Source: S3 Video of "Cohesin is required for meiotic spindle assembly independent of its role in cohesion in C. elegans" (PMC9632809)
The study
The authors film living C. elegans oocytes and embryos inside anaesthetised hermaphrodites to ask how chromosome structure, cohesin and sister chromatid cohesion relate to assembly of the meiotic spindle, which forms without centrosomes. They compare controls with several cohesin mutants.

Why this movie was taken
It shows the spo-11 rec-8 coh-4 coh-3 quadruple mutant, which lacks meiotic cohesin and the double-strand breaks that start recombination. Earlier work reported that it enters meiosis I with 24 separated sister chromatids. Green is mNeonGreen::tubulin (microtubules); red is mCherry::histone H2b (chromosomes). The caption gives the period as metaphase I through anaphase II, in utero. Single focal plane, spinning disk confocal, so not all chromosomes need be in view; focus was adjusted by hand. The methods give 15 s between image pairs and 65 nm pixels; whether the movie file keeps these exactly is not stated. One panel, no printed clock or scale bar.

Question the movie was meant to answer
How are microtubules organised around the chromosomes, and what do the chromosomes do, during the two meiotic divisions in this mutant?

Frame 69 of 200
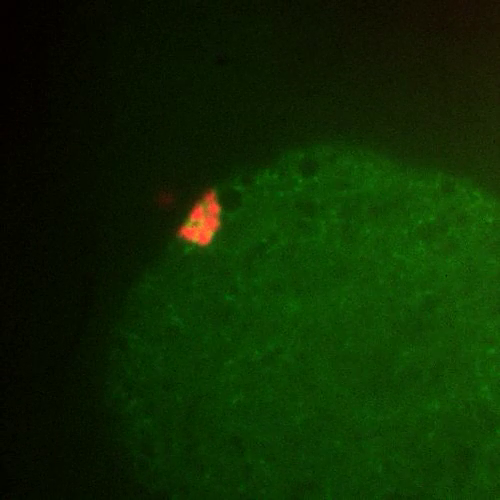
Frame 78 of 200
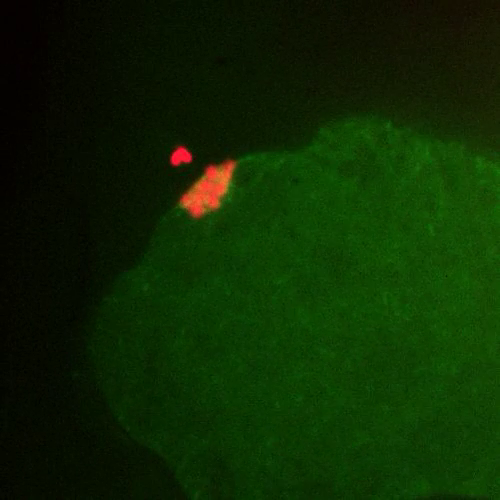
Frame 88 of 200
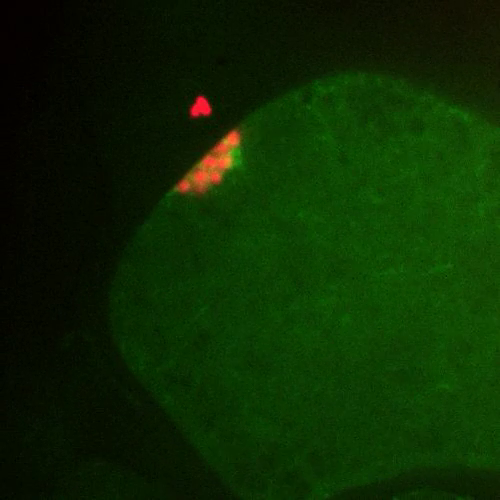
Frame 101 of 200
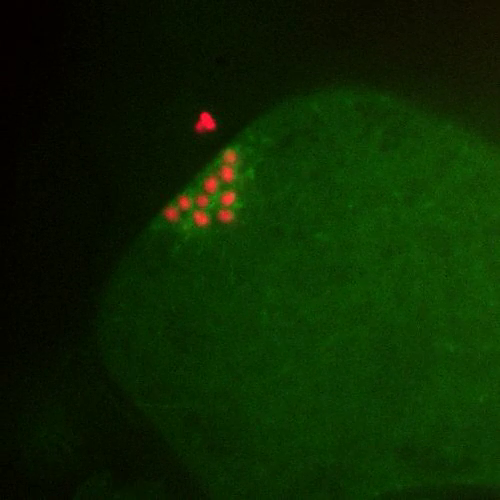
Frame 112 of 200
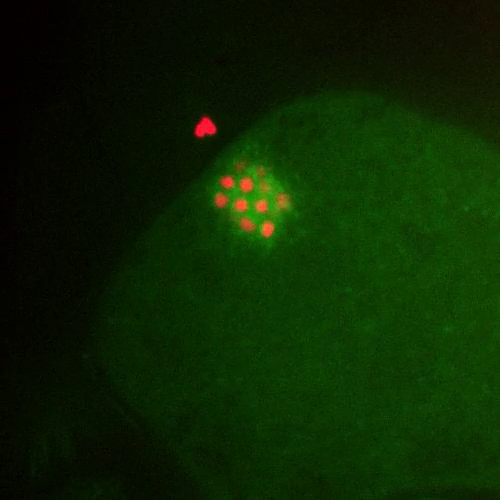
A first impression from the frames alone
Tubulin loss is followed by chromatid loosening only after the first division, so network loss alone may not release the chromatids. Seen: after the first contraction the tubulin among the chromatids fades, and by frames 91-97 the H2b bodies separate while tubulin is low. After the second contraction tubulin is already low by frames 160-165, yet the bodies stay in one compact band to frame 199, about 10 min at the nominal 15 s. This weakens the idea in the summary that losing the contracted network frees the chromatids. Inference: a cell-cycle-regulated change in chromatin stickiness, such as clustering at exit that reverses as CDK1 activity returns for meiosis II, could set cohesion of the group. Chromosome clustering at mitotic exit is known in other cells. Whether it acts here is a guess. Focus and rotation differ between the two periods.

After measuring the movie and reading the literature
Clumped chromatids reopen only before meiosis II
In three filmed worm eggs of three cohesin mutants, chromatids clumped at the end of each meiotic division but spread apart again only after the first, probably because another spindle follows the first division while a nucleus normally forms after the second.

What could not be tested comes first. No movie has an envelope or CDK1 marker, 3D spacing or an acute loss of microtubules, so the cause of clumping and release is inferred. The quadruple mutant is one embryo. One test went against the narrowest reading: in the rec-8 movie the chromatids spread while tubulin was rising, not low.

What is seen holds up. Chromatids without cohesin clump at both meiotic exits but reopen only after the first. After the first contraction the H2b cluster stays fused for about 30 frames, with a tubulin mesh visible until about frame 90. Solidity then falls from 0.93 to 0.61 by frame 96 while cluster tubulin drops from 1.70 to 1.11. Tubulin immediately round the bodies is flat near 1.16 then, and rises from frame 99 as they become fully distinct. After the second contraction that tubulin is 1.08, yet the bodies remain joined for at least 42 frames. The order survives four segmentation thresholds. A late dip to 0.79 follows a refocus; it equals the value at which the first loosening began, so a very late reopening is unlikely but not excluded.

The same pattern appears in rec-8 (12 of 12 sampled frames compact after the second division) and by eye in spo-11 rec-8, which goes on to a round nucleus. That makes 3 of 3 mutant embryos, one per genotype; the other two do segregate in anaphase I.

The ordinary explanation fits. After anaphase I the oocyte builds another spindle; after anaphase II it builds a pronucleus. The paper labels this cortical clump 'Pronuclear Formation' in rec-8, draws the apart-together cycle, and a reviewer notes that no third microtubule assembly occurs. Other work shows that pore and lamin markers return only at pronuclear formation, and BAF-1 reaches the oocyte nuclear rim about 400 s after anaphase II onset.

So the first reader was right that low tubulin does not by itself go with release, as a correlation: clumps in two embryos stay shut with little tubulin round them. Some microtubules persist in the second clump, so network loss is not complete. The proposed switch in chromatin stickiness is known from human mitosis and untested here. New microtubules helping to spread the bodies fits at least as well, and better in rec-8.

What remains new is small: in one embryo separation began before tubulin visibly regrew. I rate the finding as already known in its main part.

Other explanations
1. New microtubules spread the chromatids. For: in S2 solidity falls 0.92 to 0.29 as rim tubulin rises 1.44 to 1.62-1.71; in S3 most individualisation is at 99-106 as rim tubulin rises 1.32 to 1.51, and rim tubulin even at 91-97 is slightly above MII. Against: in S3 solidity already falls to 0.5-0.65 at 91-97 with the rim flat at about 1.16. Compatible with the best explanation. About 55% as a main contributor.

2. Loss of the contracted mesh releases the chromatids. For: in S3 MI, hull tubulin and solidity fall together (87-96); in MII some mesh persists. Against: MII rim tubulin is as low without release; S2 spreads while tubulin rises and stays clumped when it falls to 1.08-1.13. About 10% as sufficient cause.

3. Rotation or refocus mimics loosening. For: one plane, manual focus, movement at 84-88 and 187. Against: little shift over 88-99, bodies stay apart through MII, S2 and S4 agree. About 5% for the whole effect; could shift onset by a few frames.

4. The movie stops before a late second loosening. For: final solidity matches MI frame 90-91. Against: flat after a refocus step, longer than the MI compact period, S2 stays compact and S4 ends in one nucleus. About 7%.

5. Bleaching or phototoxicity prevents a second reopening. H2b dims late; no unilluminated control. About 3%.

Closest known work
Nearest: PMC9632809 (source; opened in part). Same cycle and the label 'Pronuclear Formation' after MII in rec-8. Left as new: only the measured timing of tubulin against spacing, in one quadruple-mutant embryo.

PMC11222656 (opened, passages): NPP-6 and LMN-1 do not return between anaphase I and metaphase II, only at pronuclear formation. In nocodazole, chromosomes were 'dispersed and loosely wrapped by sparse short microtubules', with no separation before pronucleus formation (12/12). Same species and stages; cohesin normal, spacing not measured in what I read.

PMC10668030 (opened, passages): oocyte envelope after anaphase II; BAF-1 at the rim about 400 s later; baf-1 RNAi gives a multi-lobed pronucleus with membrane round individual chromosomes. Differs: chromosomes segregate normally.

PMC8786303 (opened, passages; review): Ki-67 individualises chromosomes in early mitosis and clusters them at exit. Same idea in human cells; nothing I opened shows it in worm oocytes.

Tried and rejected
- First segmentation gave overflow valley values and caught debris early; the second merged the extruded body at 74-84 and 90-103. Final numbers come from checks.
- Automatic tracking of S2 failed; it was remeasured with hand-placed centres. Zoom or display changes at S2 98-102, so tubulin ratios after 98 are not compared.
- 'Tubulin loss triggers loosening', suggested by hull averages, was weakened by the rim measure (flat from 66 to 98) and by S2.
- Splice or duplicates: none; the frame 60 jump precedes the periods compared, apart from the first baseline.
- H2b dimming as decondensation dropped: focus and saturation confound it.
- S4 and S1 were not segmented (dim late signal, focus changes).
- Searches found no closer oocyte work.

